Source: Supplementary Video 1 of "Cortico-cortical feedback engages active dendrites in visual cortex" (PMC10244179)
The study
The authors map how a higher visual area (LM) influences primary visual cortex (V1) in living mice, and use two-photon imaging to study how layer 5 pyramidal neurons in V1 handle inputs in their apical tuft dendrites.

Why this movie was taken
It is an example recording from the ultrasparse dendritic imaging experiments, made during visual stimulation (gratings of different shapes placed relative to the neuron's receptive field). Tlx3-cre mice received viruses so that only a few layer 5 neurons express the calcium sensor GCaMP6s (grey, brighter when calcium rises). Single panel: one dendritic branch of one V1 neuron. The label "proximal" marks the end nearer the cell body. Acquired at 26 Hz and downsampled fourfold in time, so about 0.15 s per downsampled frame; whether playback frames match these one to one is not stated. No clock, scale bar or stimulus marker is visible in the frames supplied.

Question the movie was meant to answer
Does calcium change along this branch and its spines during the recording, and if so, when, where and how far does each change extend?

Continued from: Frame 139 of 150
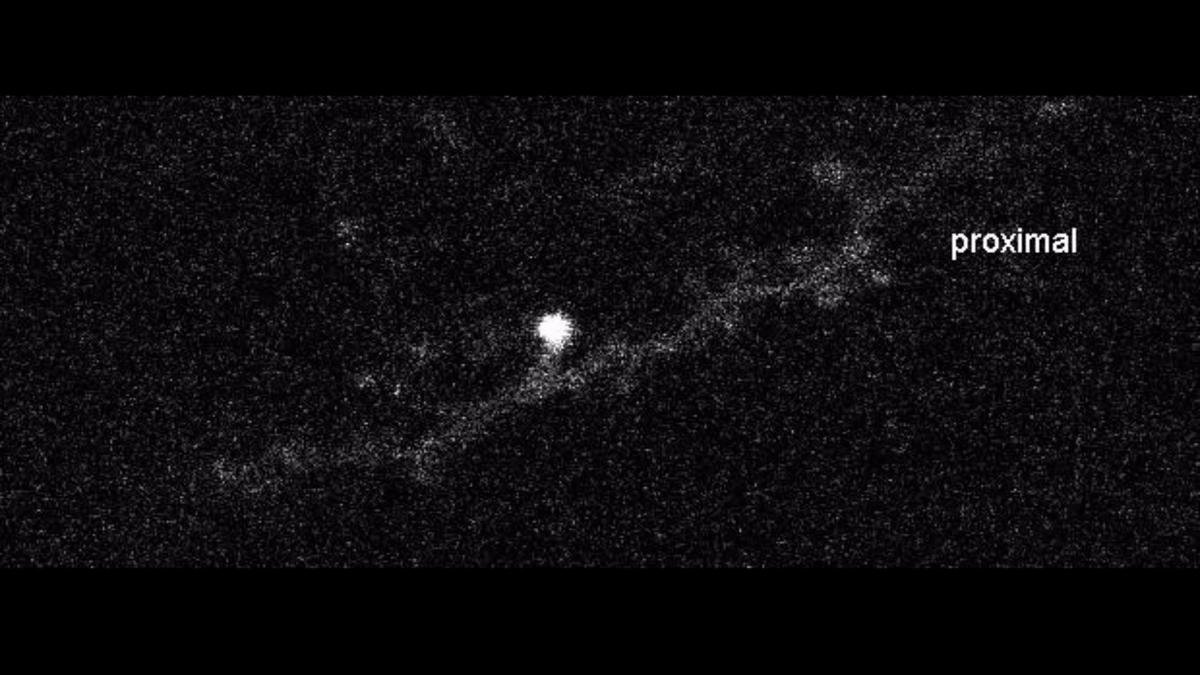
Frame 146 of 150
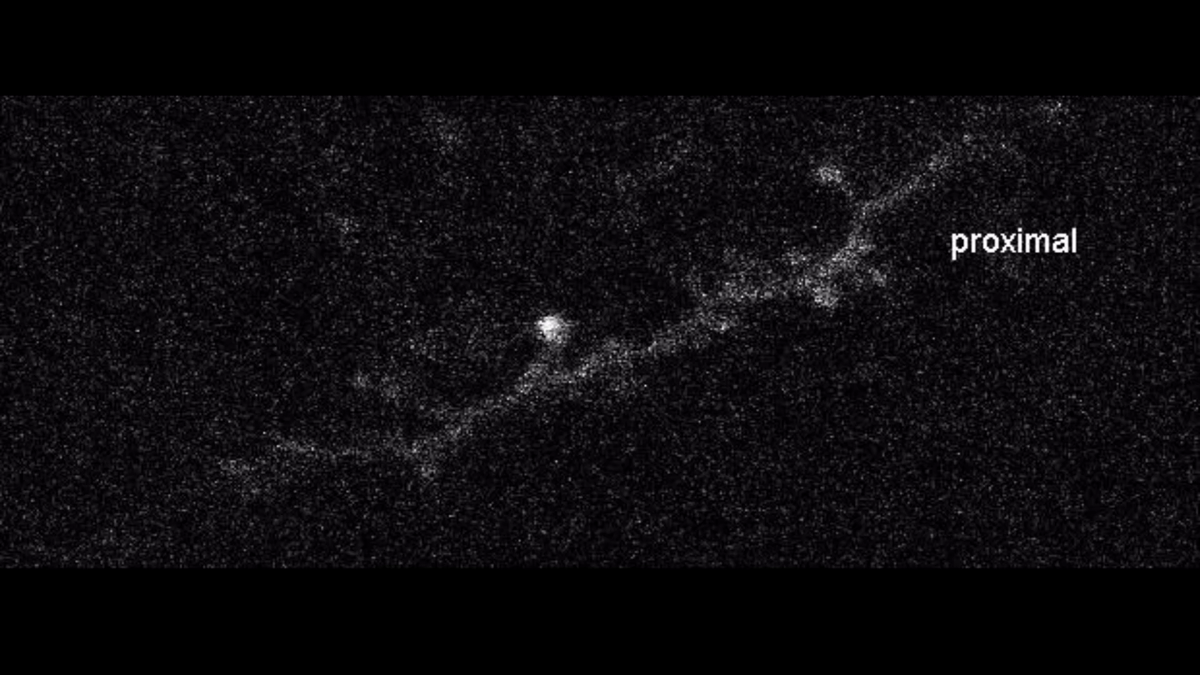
The mid-branch spine has stopped gaining calcium and is now clearing its third load, with no sign of fresh input. GCaMP6s in its head holds near the display ceiling through about frame 141, then dims steadily to frame 146, about 0.8 s if playback matches the downsampled frames. The graded fall resembles the spine's earlier decline and probably again combines calcium removal with slow sensor unbinding. The neck peaks at about frame 140 and the shaft at its base at about frame 142, just as the head begins to fall, which fits a small leak diffusing out of the head.

A second, separate rise appears in the proximal shaft. Near the base of the proximal spine, GCaMP6s in a short bend of the shaft reaches about twice its resting level by frame 141 and stays there through frame 146. The stretches on either side brighten much less and the bend does not change its width, so refocusing alone explains this poorly; a local calcium entry, perhaps at a stubby spine or in the shaft itself, is likelier. The shaft between the bend and the mid-branch spine shows no comparable rise and the two distal spines stay quiet, so neither event recruits the branch.

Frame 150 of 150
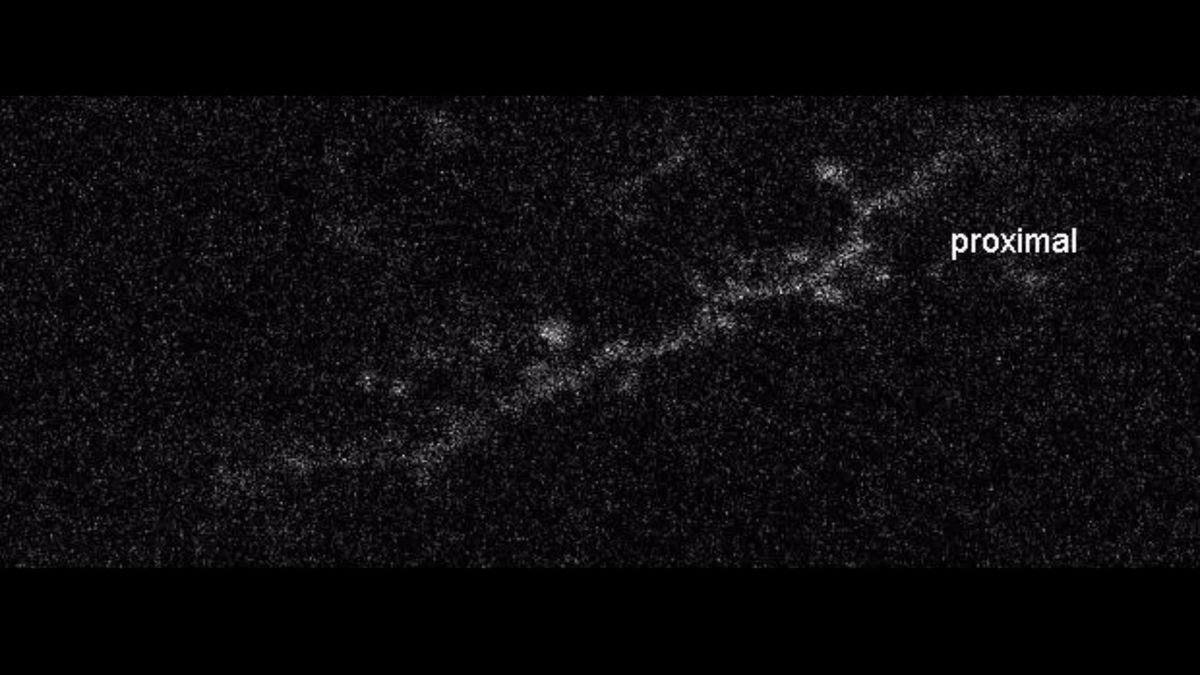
The mid-branch spine is still clearing its third calcium load when the recording ends. GCaMP6s in its head dims over about 0.6 s, if playback matches the downsampled frames, with no new rise. About 1.4 s after its plateau roughly a quarter of the rise remains, so the same mix of calcium removal and slow sensor unbinding probably sets the pace. The neck fades from view and the shaft at its base falls with it.

The bend in the proximal shaft stays at about twice its resting level to the last frame, more than a second after it rose. GCaMP6s would normally have begun to fade after one brief entry, so the input probably continues or repeats there; its end is not recorded. Small heads elsewhere on the branch only sharpen and blur.

Across the recording, the clear rises on this branch were the mid-branch spine's three loads, each with a small leak into its shaft, and the activity of one distal spine, which grew to engage a neighbouring spine and a short distal segment. A weaker rise appeared in a short proximal stretch. None filled the branch, and without stimulus timing none can be tied to a grating or to LM.

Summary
Spines on a layer 5 apical tuft branch receive excitatory synapses. Glutamate probably admits calcium through NMDA receptors, and the spine neck determines how much reaches the shaft. GCaMP6s reports the calcium with a slow decay. Times assume playback matches the 0.15 s downsampled frames.

The branch began near rest. A mid-branch spine filled by about 2.9 s (frame 19) and again by 4.6 s (frame 30), then cleared by about 8.5 s (frame 56). The shaft at its base more than doubled with each load, within about two head widths.

A distal spine head then took up calcium weakly at 10.6 s (frame 69), for longer at 11.7–13 s (frames 77–85), and strongly from 14.5 s (frame 95). The third time the adjoining shaft and the neighbouring stub spine joined in. This short segment peaked near 16 s (frames 104–107), spread weakly as far as the mid-branch spine's base, and faded by 18.5 s (frame 121). A local NMDA spike could explain it, as could summed spine inputs.

The mid-branch spine filled a third time at about 20–21.5 s (frames 131–141) and was still clearing at the end. A short bend of the proximal shaft brightened from about 21 s (frame 139) and stayed raised.

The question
Calcium does change along this branch, and the movie answers the question partly. When, where and how far are clear for the large events. Three rises filled one mid-branch spine, with about a sixth as much signal in the shaft at its base and nothing beyond about two head widths. One event engaged two neighbouring distal spines and the shaft between them (frames 95–121), falling to about an eighth at mid-branch. A weaker, local rise occupied a proximal bend (frames 139–150). No rise filled the branch, although in a second recording of the same branch one did. Brief brightenings of a few other small sites, including the proximal spine at frames 136–138, may be single inputs but compete with focus drift. The movie has no stimulus marker, so no event can be tied to a grating, and nothing identifies LM input.

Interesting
1. Two spines were each active three times while most others stayed quiet: the mid-branch spine, and the distal head at frames 69, 77–85 and from 95. They may receive frequently firing or unusually strong inputs. The repetition is fairly certain, its cause is not. Aligning many trials to stimuli would test tuning; imaging glutamate with iGluSnFR would test presynaptic release.

2. The distal head acted alone twice with little shaft signal; when the stub rose with it from frame 102, the shaft filled to a level like that of the heads, whereas the mid-branch spine's shaft reached about a sixth of its head's rise. Neighbouring inputs may cooperate, or wider necks may leak calcium. The first distal head also cleared in about half the time of the mid-branch spine (half-decay about 0.35 against 0.8 s), which fits an open neck. The shaft signal is convincing, the mechanism a guess. Uncaging glutamate on each spine alone and together, with and without NMDA receptor block, would test for supralinear summation; electron microscopy could measure the necks.

3. A separate process and spots near the proximal label brightened together at frames 84–85 and faded within about a second, without a matching rise here. In the second recording they stayed dim when this whole branch was active. Sister tuft branches of layer 5 neurons in V1 are usually highly correlated (PMC6974354), so these neurites probably belong to another cell; confidence is moderate. Tracing both, and fast volumetric imaging with a calcium-insensitive marker, would test this.

